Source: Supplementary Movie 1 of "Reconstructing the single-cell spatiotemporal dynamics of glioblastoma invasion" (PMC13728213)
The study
The authors grow GFP-labelled patient-derived glioblastoma cells as tumours in the brains of nude mice, cut 300 µm coronal slices, culture them at an air-liquid interface and film them for days to track tumour cells.

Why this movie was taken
It introduces the slice system and its untreated patient models. Green, GFP tumour cells; red, tomato lectin-DyLight 594 given in the medium, which labels endothelial cells (vessels) and microglia/macrophages. Confocal, 10x, maximum projections of planes 10 µm apart. The file joins labelled clips after a title card. Clip A: lectin staining, left a region with tumour cells, right normal brain of the same slice; 18 frames, 85 min apart, over 24 h. Clip B is U3013MG (proneural), clip G U3179MG (classical); C to F show other patient models, order not certain. Later clips are less than 2 h per frame; a clock in hours is printed in clip G (71.9 h in the last frame). Scale in the frames not known.

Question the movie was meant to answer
Does the lectin in the medium reach the tissue, and how do tumour cells from different patients move in the slice and in relation to vessels?

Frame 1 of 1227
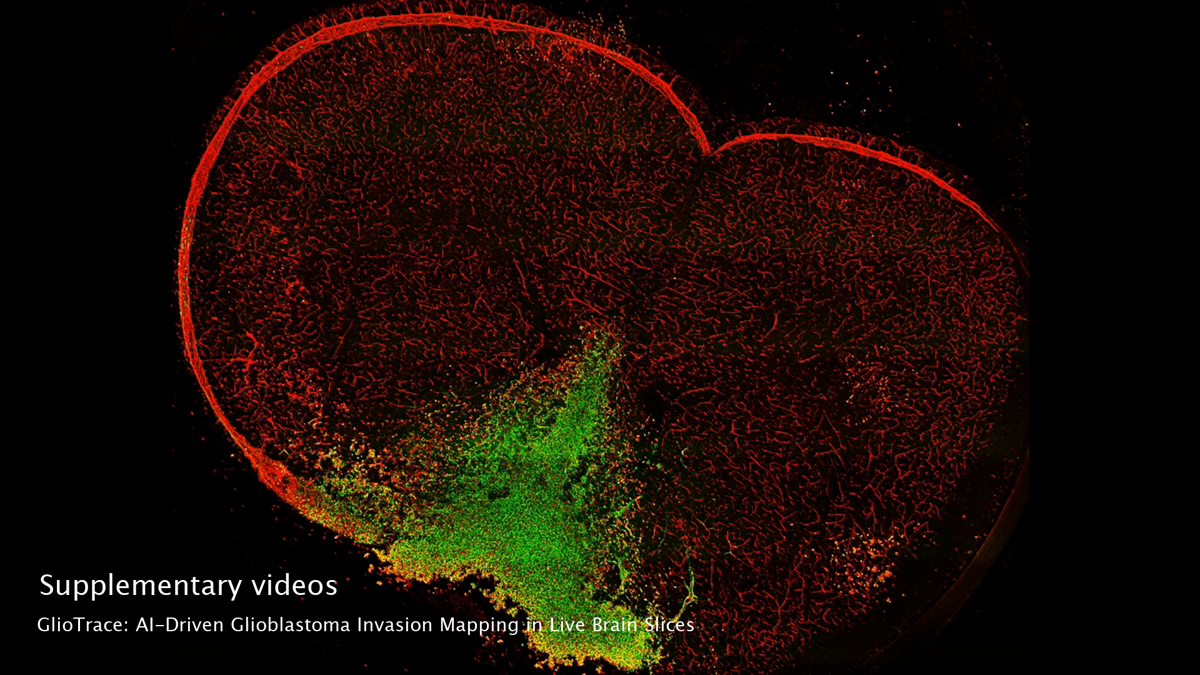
This living slice joins human glioblastoma cells to a mouse brain that has lost blood flow but kept its tissue architecture. The GFP-labelled patient cells can still divide and migrate, and lectin, which binds sugar chains on endothelium and on microglia/macrophages, has to enter from the medium by diffusion. In other work, glioblastoma cells invade by squeezing through the neuropil or following vessel walls and white-matter tracts. The movie will test how far each patient's cells use such routes, and whether the lectin shows the host structures around them.

In this title image, the tumour forms a dense mass at the slice edge, tapering into the brain below the cleft between the hemispheres. Its border is not sharp: scattered GFP-positive cells lie beyond the core, a pattern that fits diffuse infiltration, although one still image cannot show movement. Lectin outlines short capillary segments throughout the parenchyma and labels the brain surface strongly, so it has reached host tissue widely. In and around the tumour the lectin signal becomes more punctate, with fewer clear tubes, probably from macrophages/microglia and altered vessels. Where GFP and lectin coincide, the cells may be touching, engulfed or dying, or simply stacked in the projection.

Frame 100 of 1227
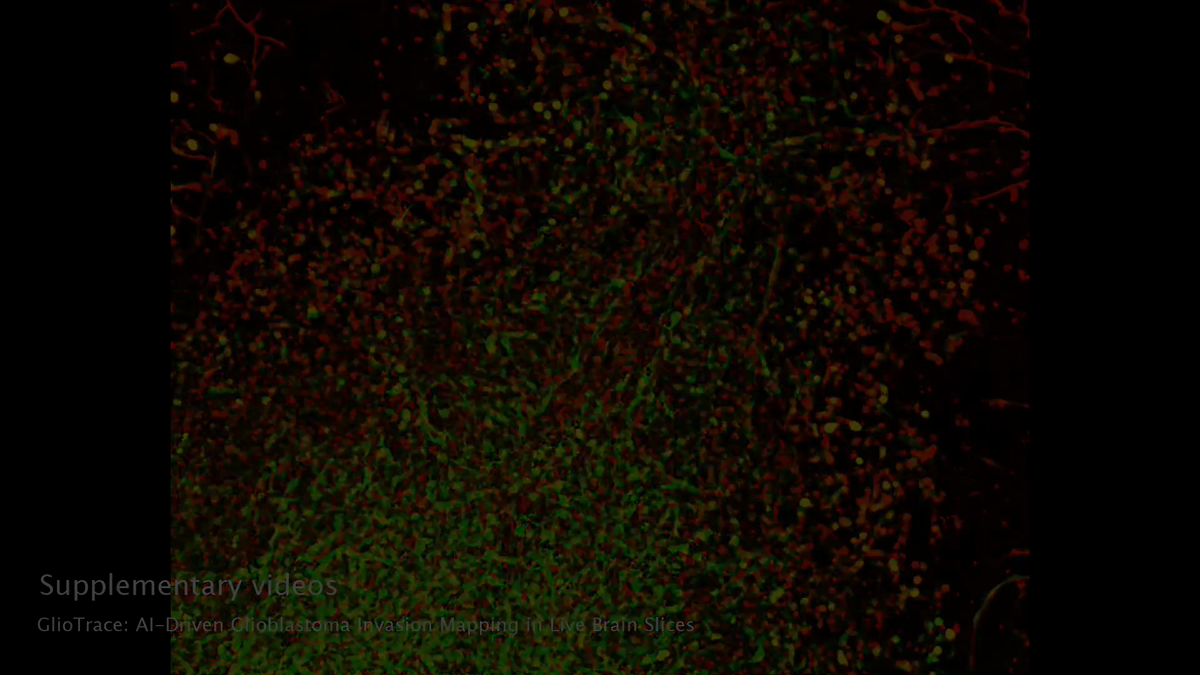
The tumour border now resolves into a zone where human glioblastoma cells and host lectin-positive cells are closely mixed. This comes from zooming into the slice, and the final dimming is a fade-out, so neither growth nor loss of GFP can be inferred.

In the core, the GFP cells are mostly elongated and densely packed, with rounded lectin-positive bodies between them. Toward the brain, GFP cells thin out and these bodies dominate a rim around the tumour, which strengthens the earlier reading that the punctate signal is mostly microglia/macrophages. In other work, glioma-derived signals such as CSF1 and CCL2 recruit and reprogramme these cells. Some round bodies carry both signals, perhaps phagocytes holding tumour debris or dying tumour cells binding lectin.

Just outside the rim, branched capillaries persist, and a few segments carry both signals. Tumour cells may lie along these walls, but projection overlap or autofluorescence could look the same.

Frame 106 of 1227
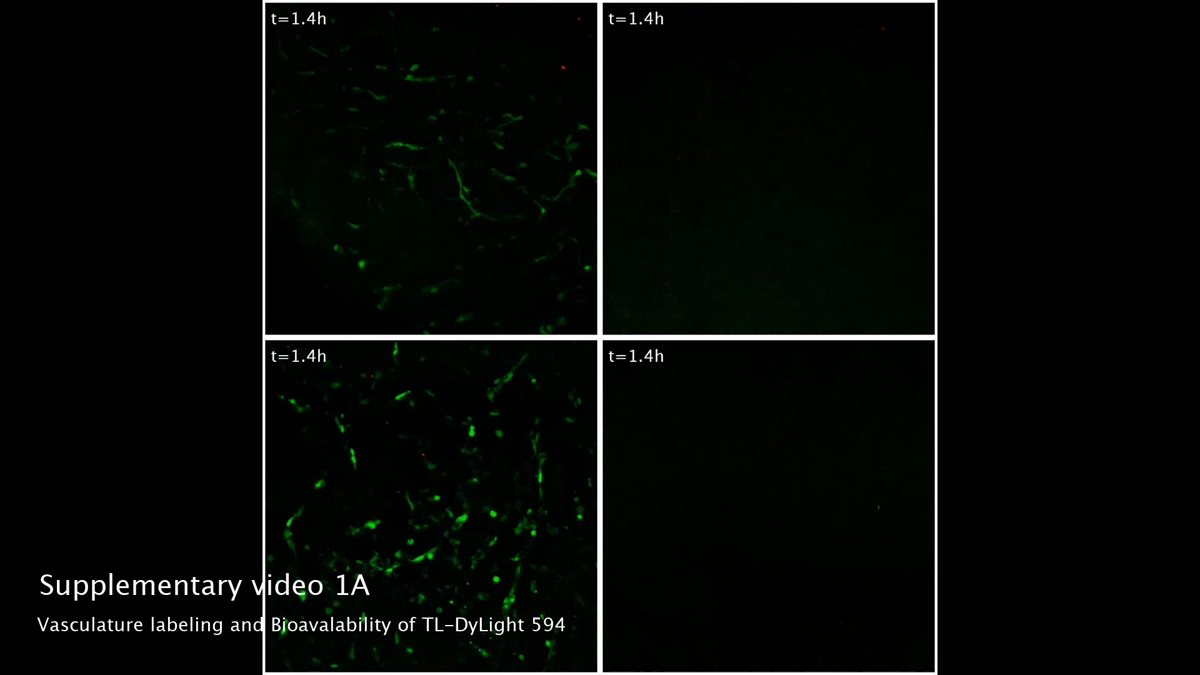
The host vessels are still almost unlabelled at 1.4 h. Lectin has probably only begun to enter: it is a large protein that must diffuse through narrow extracellular space from the medium, and the first sugars it meets would hold it back. Only a few lectin-positive specks show, in tumour regions and normal brain alike, so the missing signal does not mean missing vessels.

The GFP tumour cells already seem to trace a hidden scaffold. Many are stretched and lined up end to end in curved, sometimes branching strings, which suggests growth along vessels; fibre tracts could also align them. If lectin later appears along these strings, vessel association becomes the better reading. The lower tumour region also holds more rounded GFP cells, perhaps less attached or dividing. The normal regions have no clear GFP cells.

Bright GFP cells give almost no lectin-channel signal here, so GFP bleed-through is a weaker explanation for the double signal seen earlier, although display settings may differ.

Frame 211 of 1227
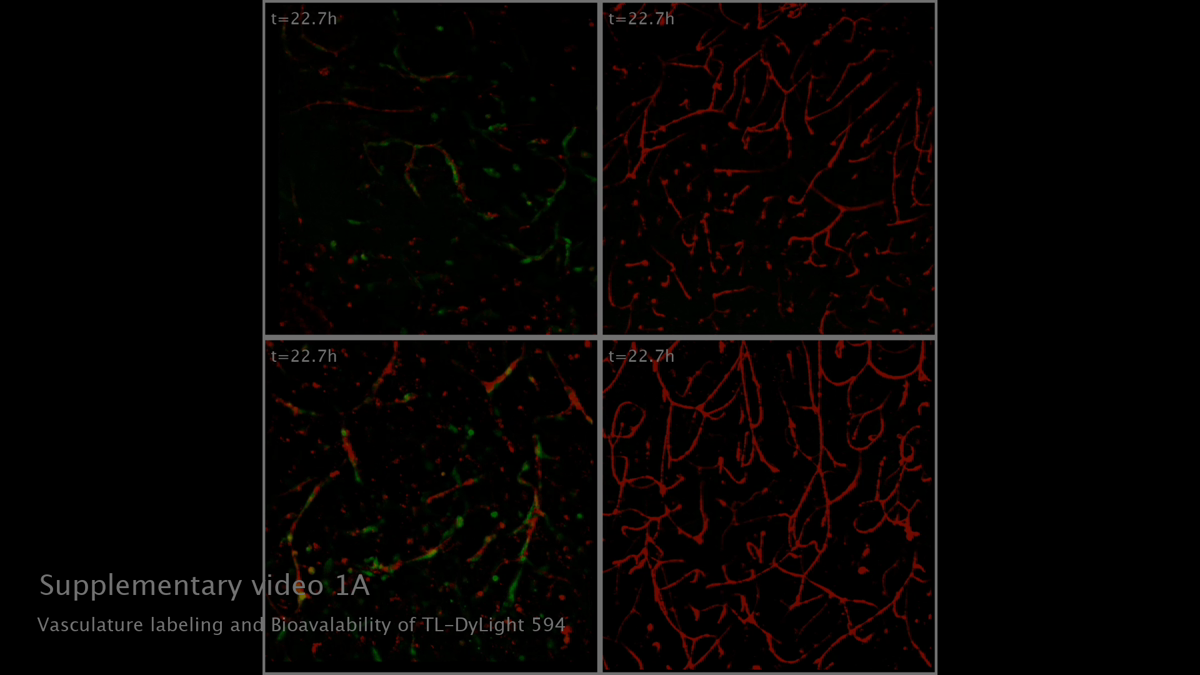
Lectin has now reached the host vessels and bound their walls, revealing a scaffold that was already there. In normal brain, capillaries are already outlined at 2.8–4.3 h, reach half their final signal by 6–7 h and then slow down, the upper region rising only about a tenth after 14 h. Their layout stays the same, so this is staining, not vessel growth. The slowing probably means that binding sites fill up, since few vessel pixels are saturated. Cut vessel ends may have let lectin in along the lumens.

The tumour regions label later and more weakly, as broken vessel segments among many lectin-positive bodies, probably microglia/macrophages, and the lower one still rises by over a third after 14 h. Vessel loss, tumour cells covering the walls, slower entry or lectin uptake by phagocytes could each explain this.

Several of the GFP strings seen at 1.4 h, including a branched one in the upper region and curved ones in the lower, now have lectin-positive tubes along them. This favours vessel association over fibre tracts there, although stacked planes cannot prove contact. Other GFP strings and rounded cells still lack a labelled vessel, so some tumour cells may be using the neuropil.

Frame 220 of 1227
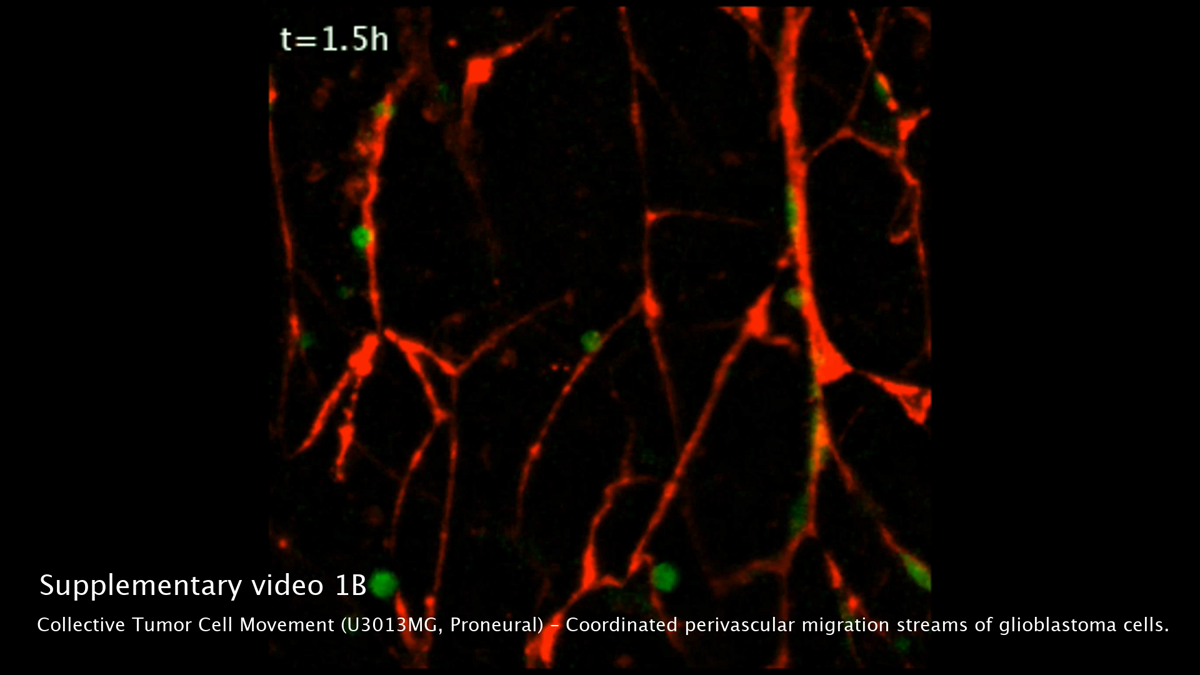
In a new slice, the proneural U3013MG cells are sparse in a still well-formed host vessel network, as expected at an invasive edge, and nearly all of them sit on or beside a vessel. Along the thickest vessel, several GFP cells are flattened against the wall and drawn out along it. This suggests adhesion to the wall, perhaps to the laminin-rich basement membrane through integrins, as in other work on vessel co-option. Other cells beside thinner capillaries are round; they may be preparing to divide, pausing between moves or poorly attached. The title calls this collective streaming, but one time point shows only position, not movement.

Lectin already marks continuous vessels at 1.5 h, unlike in clip A, so this slice was probably exposed to it before filming. The lectin-positive bodies are fewer than in clip A's tumour regions, fitting a lightly infiltrated area with less macrophage/microglial build-up.

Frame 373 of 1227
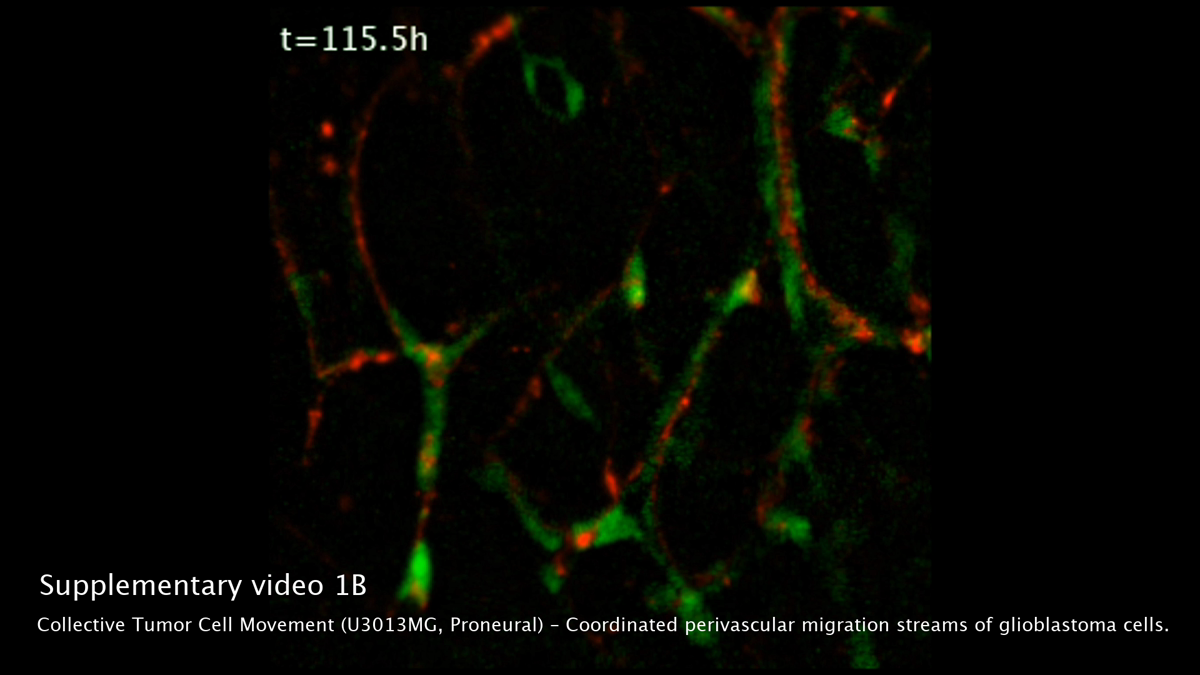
The U3013MG cells have colonised the host vessel network, using it as a track. Until about 24 h they stay few. Single cells then slide down a lower branch of the thickest vessel (about 30–45 h), elongated cells line its trunk by 39 h, and thinner capillaries and forks fill from 60 h. Growing cover along the same routes supports perivascular invasion, probably by integrin grip on the basement membrane. More GFP cells could mean arrival or division, and neighbours sharing a wall need not be coordinated.

Roundness is not permanent here. The round cell beside the central capillary stays put to 66.0 h, far too long for mitosis, flattens against the wall from 69.0 h and is drawn out along it by 82.5 h; a larger one near the field's edge does much the same. A few late spindle cells cross tissue between labelled vessels, perhaps in neuropil.

Lectin fades and breaks up, even where no GFP cells sit, so tumour cover alone cannot explain it. In healthy slices seeded with tumour cells in the same study, labelled vessels persist to 142 h, so time in culture alone is a weaker explanation; bleaching, lectin uptake or endothelial decline could contribute. Some capillaries also shift or disappear from view.

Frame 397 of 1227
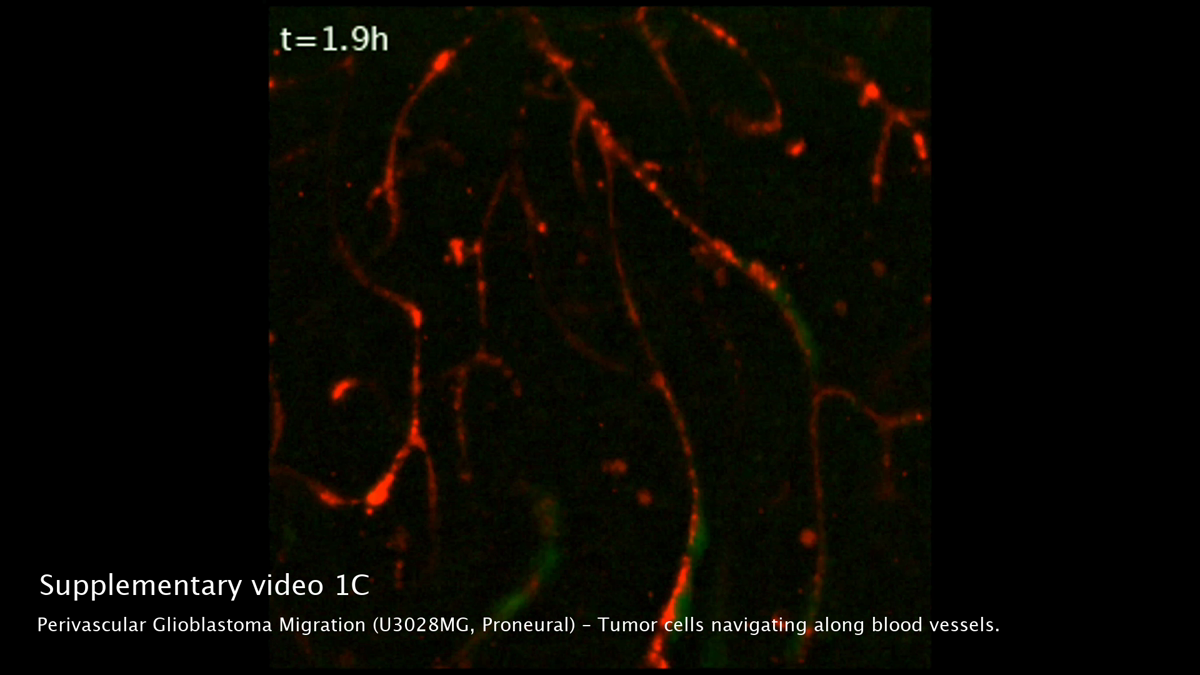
The slice now holds a second proneural model, U3028MG, at an early stage of invasion: its few GFP cells have reached a branching host vessel network that is still mostly bare. The clearest cells are thin and bent to the curve of the wall, one on the lower part of the long central vessel and one just before a fork on the neighbouring vessel, which suggests they adhere along the wall rather than merely lie near it. A third curved group has only patchy lectin beside it, so it may follow a poorly labelled vessel or lie in neuropil. The weak GFP could reflect low expression, depth or display settings.

Lectin already marks long vessels at 1.9 h, so this slice too was probably stained before filming. The scattered rounded bodies are probably microglia/macrophages. The bare vessel lengths offer a good test: directed migration should carry GFP cells along them.

The U3013MG cells kept their perivascular positions to 117.0 h; their dimming was only a fade-out.

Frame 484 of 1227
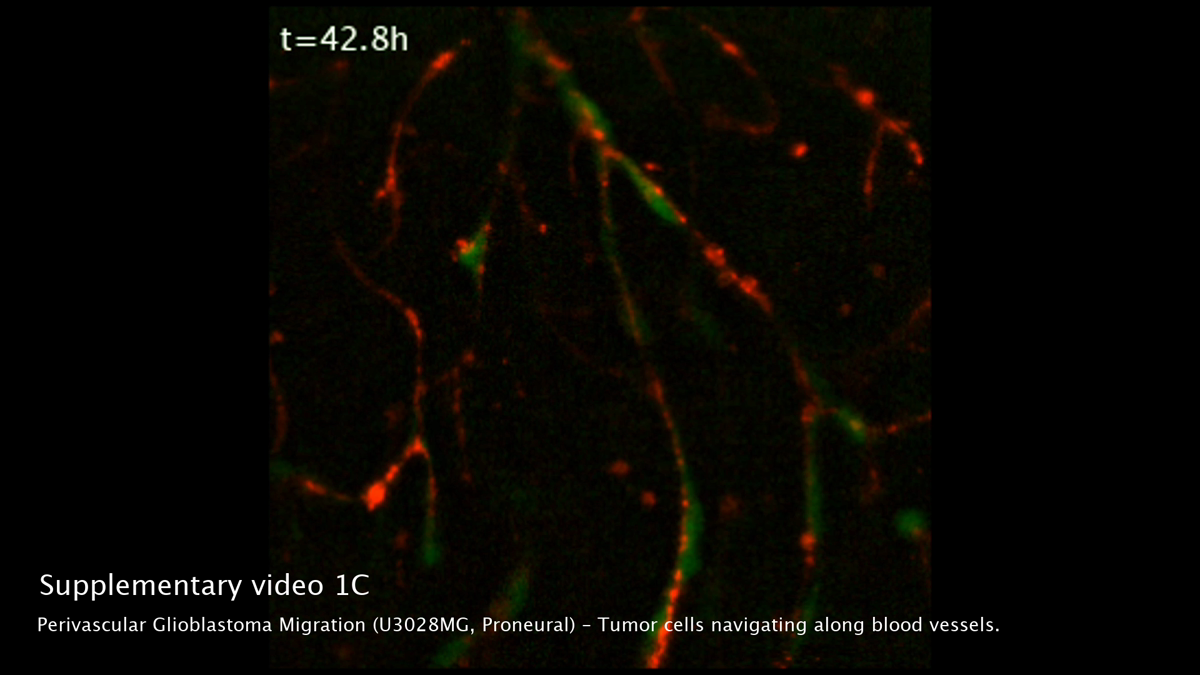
The U3028MG cells are using the vessels as two-way tracks, as the bare-wall test predicted. On the right-hand vessel, GFP cells on the lower stretch at 14.2 h climb to its middle by 19.0 h, sit there as bulky bodies at 22.8 h and spread on to the trunk and its first fork by 36–43 h. Others go the opposite way: GFP extends down to the lower fork by 34.2 h and into the side branch by 42.8 h.

Several cells are bulky or rounded at 16–25 h and drawn out along the wall later. This fits stop-and-go migration, probably through cycles of integrin adhesion and actomyosin contraction; division could also explain some rounding.

Not all movement is perivascular. One cell climbs the left-hand vessel from its fork (19.0–19.9 h), leaves the wall at a bend by 21.8 h, spans the gap at 22.8 h and reaches a lectin-positive cluster on the neighbouring faint vessel by 24.7 h, where it becomes compact by 30.4 h. It thus crosses between two walls in about three hours, probably through neuropil or along an unlabelled link. The vessels largely keep their layout, so the cells are exploiting existing vessels rather than new growth.

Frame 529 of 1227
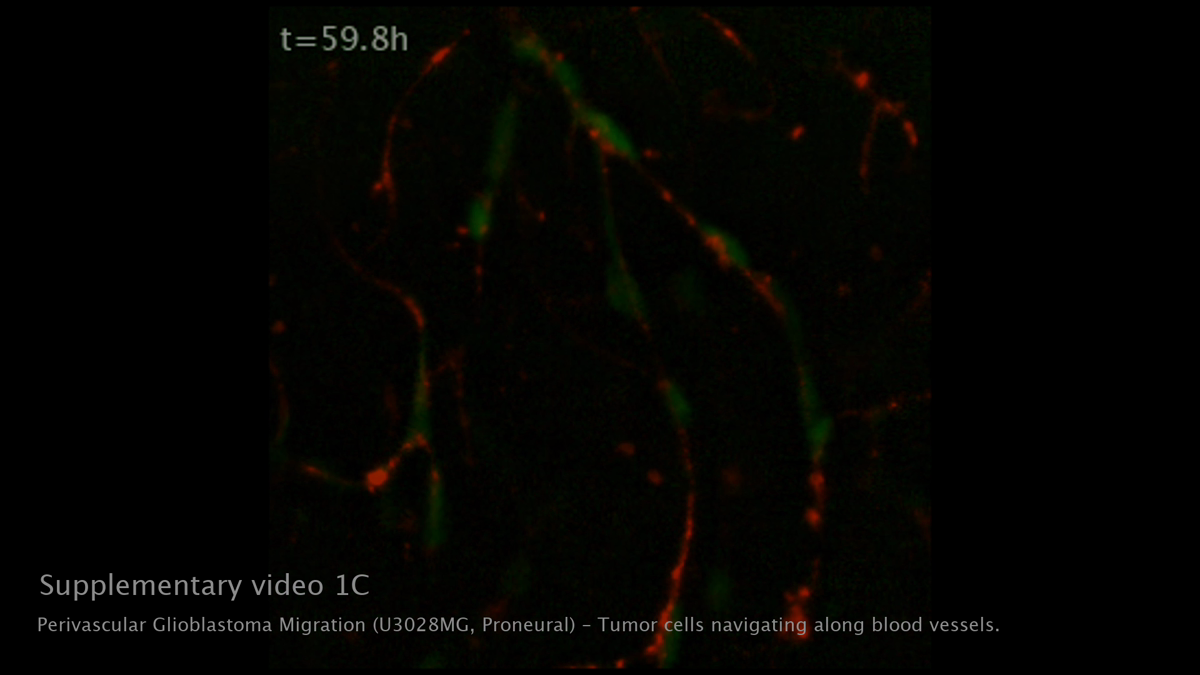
The U3028MG cells keep patrolling the same vessels in both directions, and a fork acts as a meeting and turning place. On the right-hand vessel, the cell in the side branch is compact at 44.6–48.4 h and comes back onto the fork by 50.3 h, so it reverses. A second cell climbs from the stretch below and merges with it at the fork by 53–56 h, and from 56.0 h GFP is drawn out from there toward the trunk. Either cell could supply that trunkward end. Reversal probably means letting go of one wall and pulling along another.

On the central vessel, a cell climbs trunkward from 50.3 to 59.8 h, and GFP spreads above the left-hand fork from 58.9 h.

The compact cell by the lectin-positive cluster stays there, shifting only onto the adjacent wall. A different cell comes to it: GFP leaves the trunk at 42.8 h, stretches down the faint vessel, has separated from the trunk by about 54 h and ends beside the compact cell. The faint vessel is therefore still a usable track.

Below the right-hand fork, the wall is left by GFP cells and its lectin becomes beaded and gapped, perhaps through endothelial decline or phagocytes. The final dimming is a fade-out.

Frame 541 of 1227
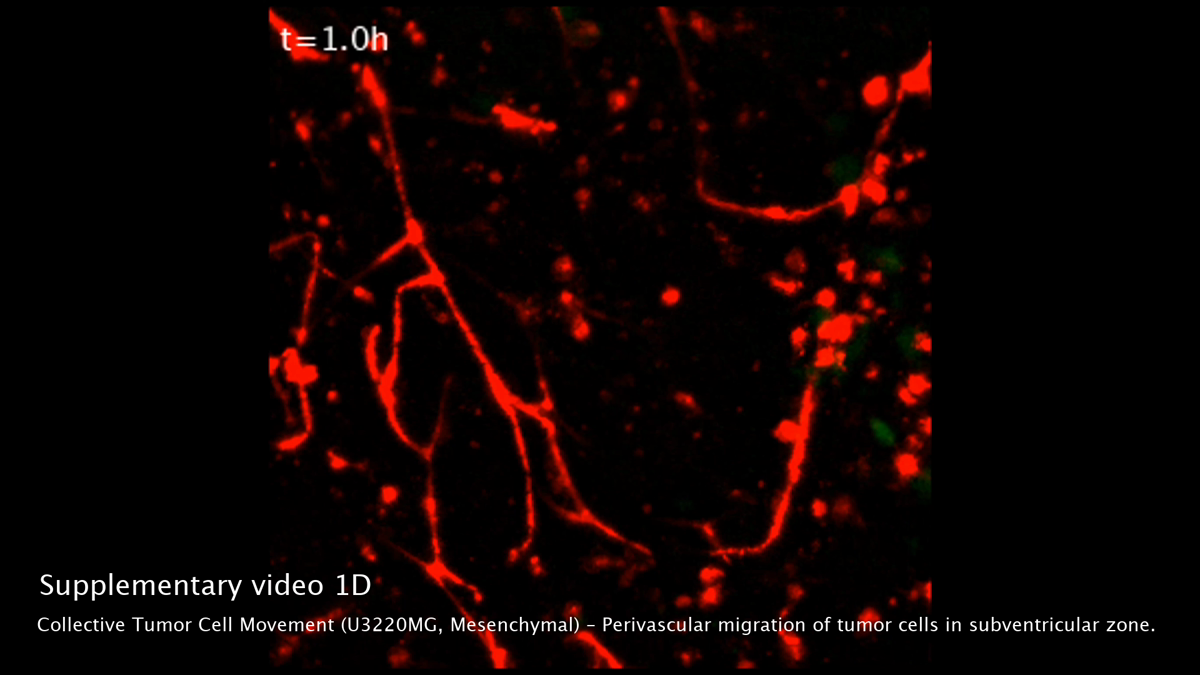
The U3220MG mesenchymal cells are only just reaching this stretch of the subventricular zone at 1.0 h: a few faint GFP cells sit along one side of the field, while the branching host vessels on the other side appear bare. Where GFP does show, it lies among crowded rounded lectin-positive bodies near the ends of two vessels, so tumour and host cells probably share a front. These bodies, most likely microglia/macrophages, are more numerous than in the two proneural clips. In other work, mesenchymal glioblastomas are macrophage-rich, but local tissue, slicing injury or saturated lectin display could also explain this.

Subventricular vessels and secreted factors such as CXCL12 and pleiotrophin attract glioma cells in other studies; nothing here tests that yet. If the titled collective perivascular movement occurs, GFP cells should advance from this side along the two nearby vessels, several together. Strong lectin labelling again suggests staining before filming.

